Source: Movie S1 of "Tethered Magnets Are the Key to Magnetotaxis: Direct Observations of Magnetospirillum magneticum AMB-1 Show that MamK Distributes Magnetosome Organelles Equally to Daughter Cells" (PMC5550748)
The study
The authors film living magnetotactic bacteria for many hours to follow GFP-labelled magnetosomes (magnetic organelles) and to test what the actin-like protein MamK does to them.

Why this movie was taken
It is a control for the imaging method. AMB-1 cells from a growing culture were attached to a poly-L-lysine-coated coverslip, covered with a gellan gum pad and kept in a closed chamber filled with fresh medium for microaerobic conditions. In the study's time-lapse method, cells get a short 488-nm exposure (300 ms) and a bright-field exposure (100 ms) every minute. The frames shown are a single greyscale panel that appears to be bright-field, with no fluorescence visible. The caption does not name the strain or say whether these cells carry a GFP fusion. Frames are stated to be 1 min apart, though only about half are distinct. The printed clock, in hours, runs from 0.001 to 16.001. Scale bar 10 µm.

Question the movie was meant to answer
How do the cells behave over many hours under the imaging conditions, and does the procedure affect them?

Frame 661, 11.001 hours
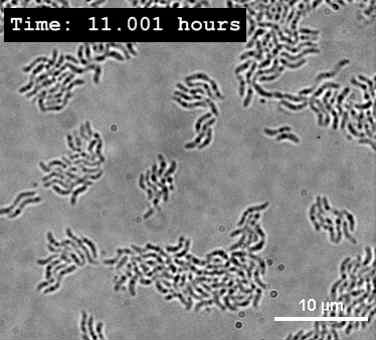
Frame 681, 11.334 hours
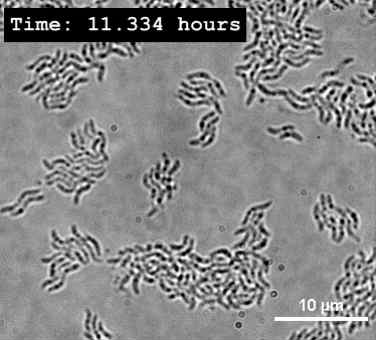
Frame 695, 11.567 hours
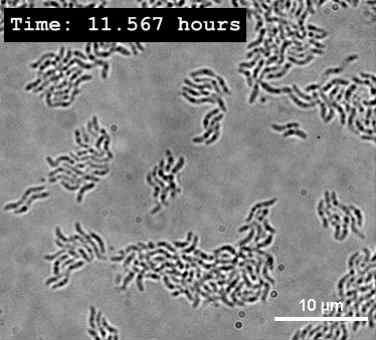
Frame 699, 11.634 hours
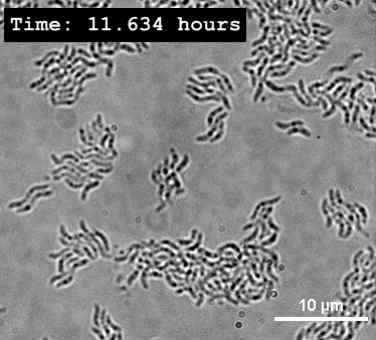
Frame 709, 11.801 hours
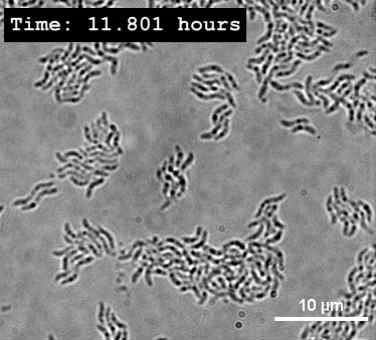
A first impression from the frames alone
Living cells of every colony slide together over the coverslip, from about 10.3 hours to the end. Seen: the isolated sisters, central group, left cluster and large lower colony all shift the same way by about 6-7 µm. A small dark particle to the right of the isolated sisters, the ring particles below the large colony and several dark bodies do not move, so stage drift is excluded. The slide starts late, peaks near 11.6 hours (about 0.5 µm in 4 minutes), then continues at roughly 1.5 µm per hour. Inference: a creeping or shrinking gellan pad carries the cells and poly-L-lysine holds them only weakly. This matters because magnetosome tracks in the coverslip frame would contain whole-cell motion and sudden cell rotations. A biological drive such as taxis is less likely because packed colonies move without breaking up.

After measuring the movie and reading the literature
Sliding mount drags all bacteria over the glass
In the last six hours of this 16-hour control movie all eight tracked colonies slide about 6 µm the same way past specks and a few cell-derived bodies that stay put, most likely because the soft gel lying on them shifted, though the gel itself was not seen to move.

What could not be tested comes first: nothing in the gel pad can be followed, and no fixed-cell or bead control exists, so the cause of the slide is inferred.

The slide itself is real. From about 10.2 h, 8 of 8 tracked groups move to the upper right, reach 2.7 µm/h at 11.2-11.7 h, jump about 0.5 µm in four minutes at 11.6 h and go on at about 1 µm/h, reaching 5.7-6.5 µm by the end. A block test over the field agrees: 123 of 148 to 158 of 163 or more of the matched blocks follow the common vector in each of six windows, though only 132 of 162 do so within 2.5 px in the last. Most late outliers move the same way a little further; three blocks jumped against the slide and were not checked individually.

Specks that stay fixed could be dust on the optics. The better marker is biological: one dark body forms inside the central colony at about 4 h and holds its place to 16 h while the colony leaves; a second is left from about 12.5 h, a third still crept about 2 px, and remnants of a cell stay too, while other dark bodies travel with the colony. So cells slipped relative to a surface, most simply the coverslip (inference).

One near-rigid field, one stop-go clock (step correlation 0.90) and equal motion of large and small colonies fit a pad dragging the cells, about 80%. Methods describe such a loose pad. Against it: the big slide is in one of three usable movies, the 1-µm shift in S2 partly reverses, and S2 and S4 do not exclude stage drift. Shrinkage is not shown.

The paper does not mention the slide in passages read or in Figs 1-4, S1 and S2; it acknowledges image drift in the diffusion analysis. The nearest paper opened corrects frame shifts blamed on the stage (PMC4122790); pad desiccation is also known (PMC3073907). Only the measurement here is new.

For the biology this is a mounting artefact. By my estimate the usual slide rate would add about 0.0005 µm²/min to a diffusion coefficient, against published 0.02-0.1; only the minutes-long peak would matter. The growth control stands. One bead in the pad and one on the glass would settle the cause.

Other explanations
1. Stage drift with the specks being dust on the optics: about 5% for S1. Against: one body that formed in a colony stays fixed for about 12 h while the colony leaves. This rests mainly on 1 body, with 1-2 later deposits and one set of remnants. Not excluded for S2 and S4.
2. Bodies stuck to a pad that stays still while coverslip and cells move together under the lens: about 5%. The pad would have to be fixed to the microscope; no depth data exclude it.
3. Flow or film drainage between pad and glass: about 7%. Colonies of very different size move equally, which suits a solid carrier better.
4. Motility, taxis or magnetic pull: about 2%. Against: one shared clock and a rigid field. The three unverified blocks that jumped against the slide are the only measurement that could favour it.
5. Growth pressure: under 1%; separate colonies would move apart.

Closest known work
Nearest opened: PMC4122790, translational shift between frames in bacterial movies, corrected by registration, attributed to the motorised stage. Same: whole-field shift. Different: here cells move while cell-derived bodies stay, so the cell layer slips.
PMC3073907 (opened): pad desiccation and cell movement in Z under a pad on a coverslip; no lateral slide in the passages read.
PMC5059902 (opened): MSR-1 time-lapse on agarose pads; images aligned with StackReg in the FRAP and photoconversion analysis; no slide described in the passages read.
PMC11302142 (opened): registration-based jitter correction.
PMC10853819 (opened): pad flatness and image quality.
PMC11355451 (abstract only): stage drift correction.
Left as new: only the measurement of this slip in this movie.

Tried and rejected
- Contrast change of ring particles as proof that they lie in the sample: rejected, changes occur when cells pass the windows.
- Strain test for shrinkage: inconclusive.
- Late templates of the dark bodies failed in crowded colonies; kymographs used instead. Early traces of (178,191) and (188,167) are not relied on.
- Noisy small-patch tracking in S2 and S4, replaced by a check.
- "Sudden cell rotations": about 1 degree net across the field; single cells not measured.
- Impact on magnetosome data, my estimate: directed motion at v adds about 7v²/4 to a diffusion slope fitted over 1-6 min. At 1 µm/h that is about 0.0005 µm²/min, far below the published 0.02-0.1 µm²/min. At the peak (0.125 µm/min) it is about 0.03, inside that range, but only for minutes and in a movie not stated to be used for diffusion. This weakens the first reader's claim that the slide matters.
- Two scripts failed on errors.

